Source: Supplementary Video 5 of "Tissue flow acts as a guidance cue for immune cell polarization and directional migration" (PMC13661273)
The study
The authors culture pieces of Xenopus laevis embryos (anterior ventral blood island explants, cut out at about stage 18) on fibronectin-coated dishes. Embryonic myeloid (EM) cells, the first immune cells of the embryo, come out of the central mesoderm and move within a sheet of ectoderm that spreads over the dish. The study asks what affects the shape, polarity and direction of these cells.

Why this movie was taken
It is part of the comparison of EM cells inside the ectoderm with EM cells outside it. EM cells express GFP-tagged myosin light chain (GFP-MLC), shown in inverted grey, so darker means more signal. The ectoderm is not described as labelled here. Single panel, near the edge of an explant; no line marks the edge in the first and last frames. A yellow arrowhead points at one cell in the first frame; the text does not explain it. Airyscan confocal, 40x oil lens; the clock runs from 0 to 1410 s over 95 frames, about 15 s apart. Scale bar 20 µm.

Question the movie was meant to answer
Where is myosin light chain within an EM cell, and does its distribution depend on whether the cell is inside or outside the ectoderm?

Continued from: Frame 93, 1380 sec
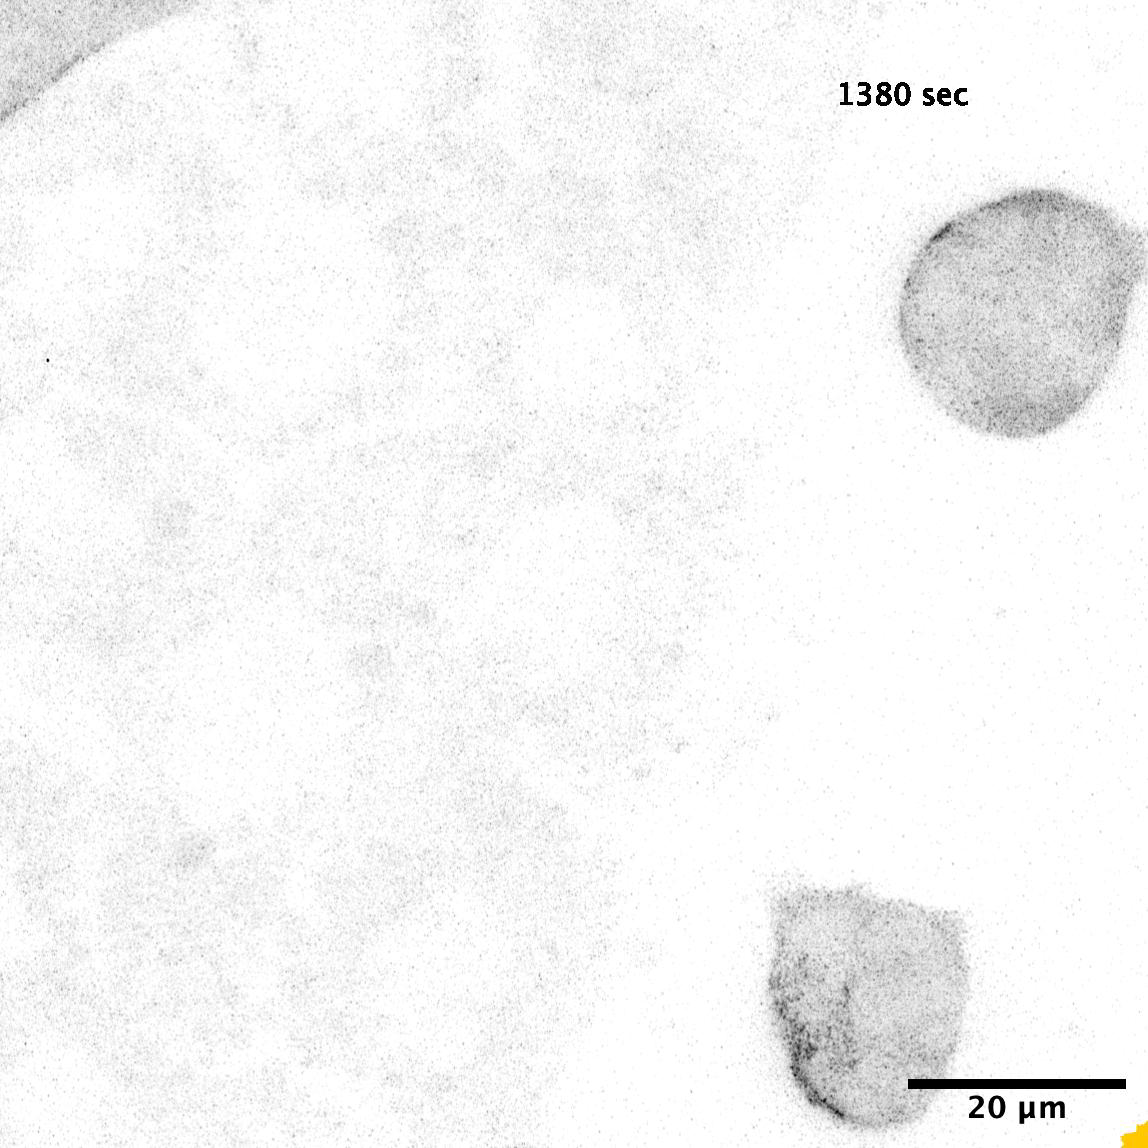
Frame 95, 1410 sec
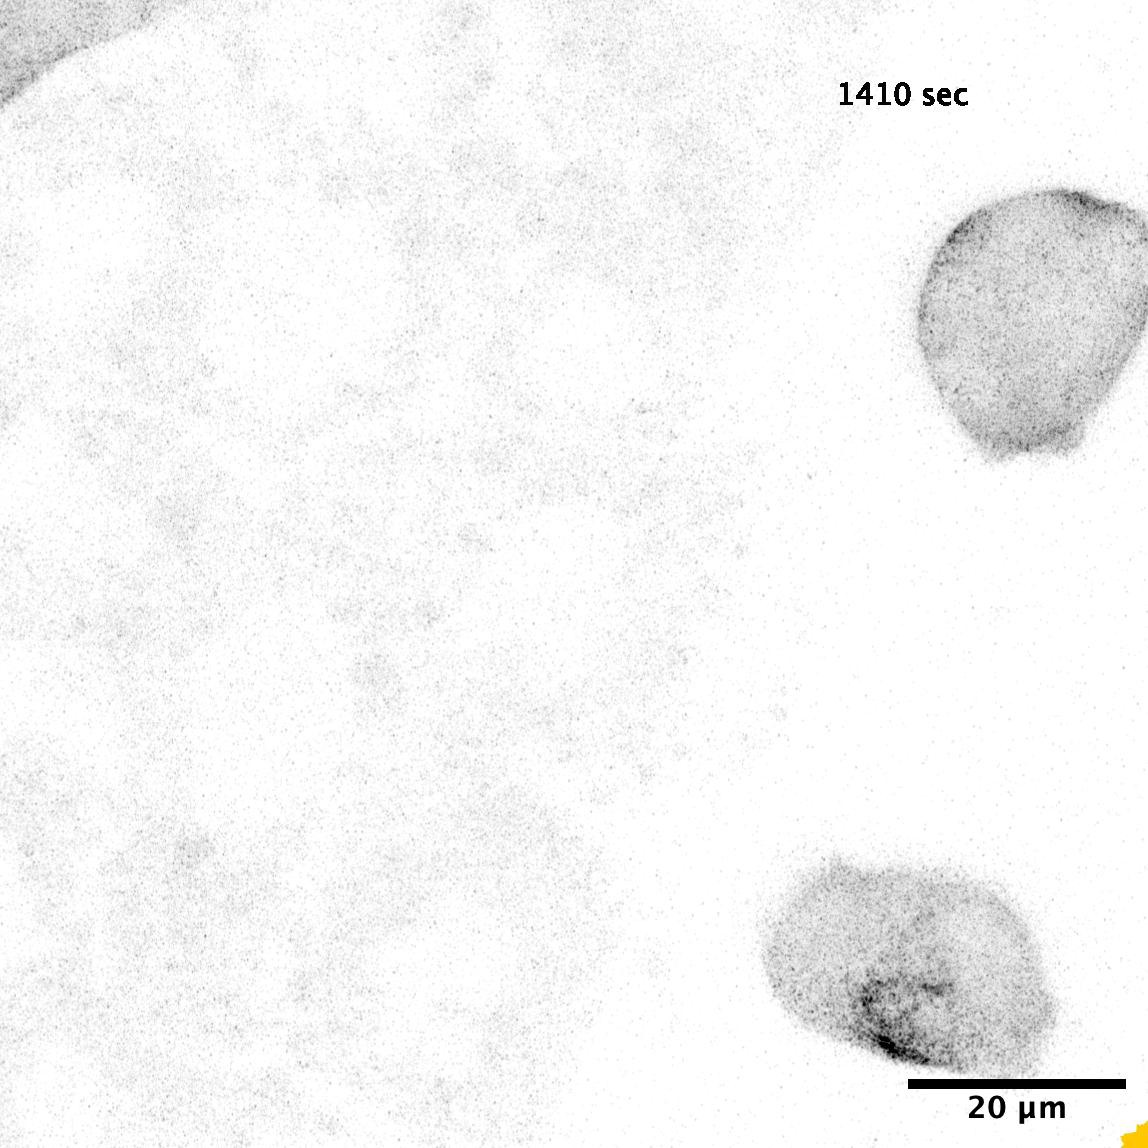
The border cell pulls in its myosin-rich rear and spreads sideways, so even a working rear outside the ectoderm is quickly reshaped. By 1395 s MLC rims a narrowed rear knob, which advances about 5 µm as the front gains 3-4 µm. The front then slips back slightly while the knob merges into the body, leaving a dense patch with a curled strand, probably collapsed cortex. MLC-poor margins widen the cell from about 18 to 27 µm, mostly toward the dish, as if contraction pushed cytoplasm where the cortex was weaker, though actin assembly could add to this.

The marked cell partly repolarises: its back advances about 1.5 µm, its dish-facing protrusion broadens, and brief MLC foci form on its flank. A small lobe extends beyond an MLC line.

The deeper cell's visible edge recedes slightly as its MLC line fades.

Overall, the longer neighbour inside kept the steadiest myosin rear, while cells outside could polarise but often changed axis. The marked cell also varied while partly inside, so these few cells suggest a difference in persistence, not a strict switch at the ectoderm's edge.

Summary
In these embryonic myeloid cells, myosin II contracts parts of the cortex while regions without a myosin band protrude. At 0 s the marked cell, apparently inside the ectoderm, held MLC in a cap at its pointed end. That end retracted as a front extended toward the dish, and by 180 s MLC lay opposite the front. Rear and front advanced together for a while, with the part outside spreading wider. From about 405 s a second MLC band formed on the exposed flank, so by 510 s the cell had myosin at two sites. Its head then retracted and re-spread repeatedly, with MLC reaching the front at about 765 s. The cell was probably free by 1230 s and used one strong rear band at about 1260–1275 s. It rebuilt an equally dense arc on another side at 1365 s, which thinned within 15 s, and it ended nearly round with a small protrusion. The third cell, at the border or outside, built and lost myosin caps repeatedly. The longer neighbour, inside, kept MLC at its narrowing rear, dense until about 1110 s, and advanced until it left view.

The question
The movie answers this partly. Inside the ectoderm, MLC concentrates at a narrow rear (marked cell and longer neighbour, 0 and 180 s). As the marked cell crosses, MLC also appears on the exposed flank (510 s) and near the front (765 s), and it ends as a thin rim with small patches (1410 s). Distribution therefore changes with position, mainly by becoming less persistent. It is not simply lost: cells outside can still form a dense band (third cell, 765 s; marked cell, 1260 and 1365 s), and rear MLC also faded while the marked cell was partly inside (by about 360 s). There are few cells, mostly only the neighbour's rear is in view, and no control separates position from elapsed time. The ectoderm's edge shows only as faint background, which itself advanced about 10 µm toward the dish. Cause is therefore unproven.

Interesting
1. Pale lobes repeatedly extend beyond MLC lines (marked cell, 510–525 s; third cell, 720 s). They could be blebs leaving old cortex behind, though folds or actin-driven ruffles are possible. I am moderately sure for the rounded lobes. Imaging membrane and F-actin together in three dimensions would test this.

2. Outside, the third cell swung its densest MLC by about a right angle (765–840 s) as one lobe withdrew, then had it back on the ectoderm-facing flank by 870 s. Without surrounding ectoderm, local contraction might keep resetting the axis. In zebrafish progenitors, confinement raises cortical myosin, and rearward cortical flow stabilises polarity (PMC4328143), so the ectoderm might act as such a confinement here. The marked cell's outline also shrank from about 750 to 400 µm² as it left, as if it had been flattened inside, though a change of focus could contribute. The turn is clear, the cause a guess. In a companion movie, compressed EM cells travel much farther than uncompressed ones; imaging MLC in compressed cells, and local optogenetic RhoA activation inside and outside, would test it.

3. From 1125 to 1170 s the marked cell's front gained about 4 µm and its back about 2 µm while MLC was almost diffuse. Slow advance may not need a strong rear cap, which may serve mainly for the larger pulls, such as the 7 µm shift of the back by 1275 s. I am moderately sure, as MLC outside the focal plane could be missed. Acute ROCK or Arp2/3 inhibition during crossing, with front and rear tracked separately, would test it.

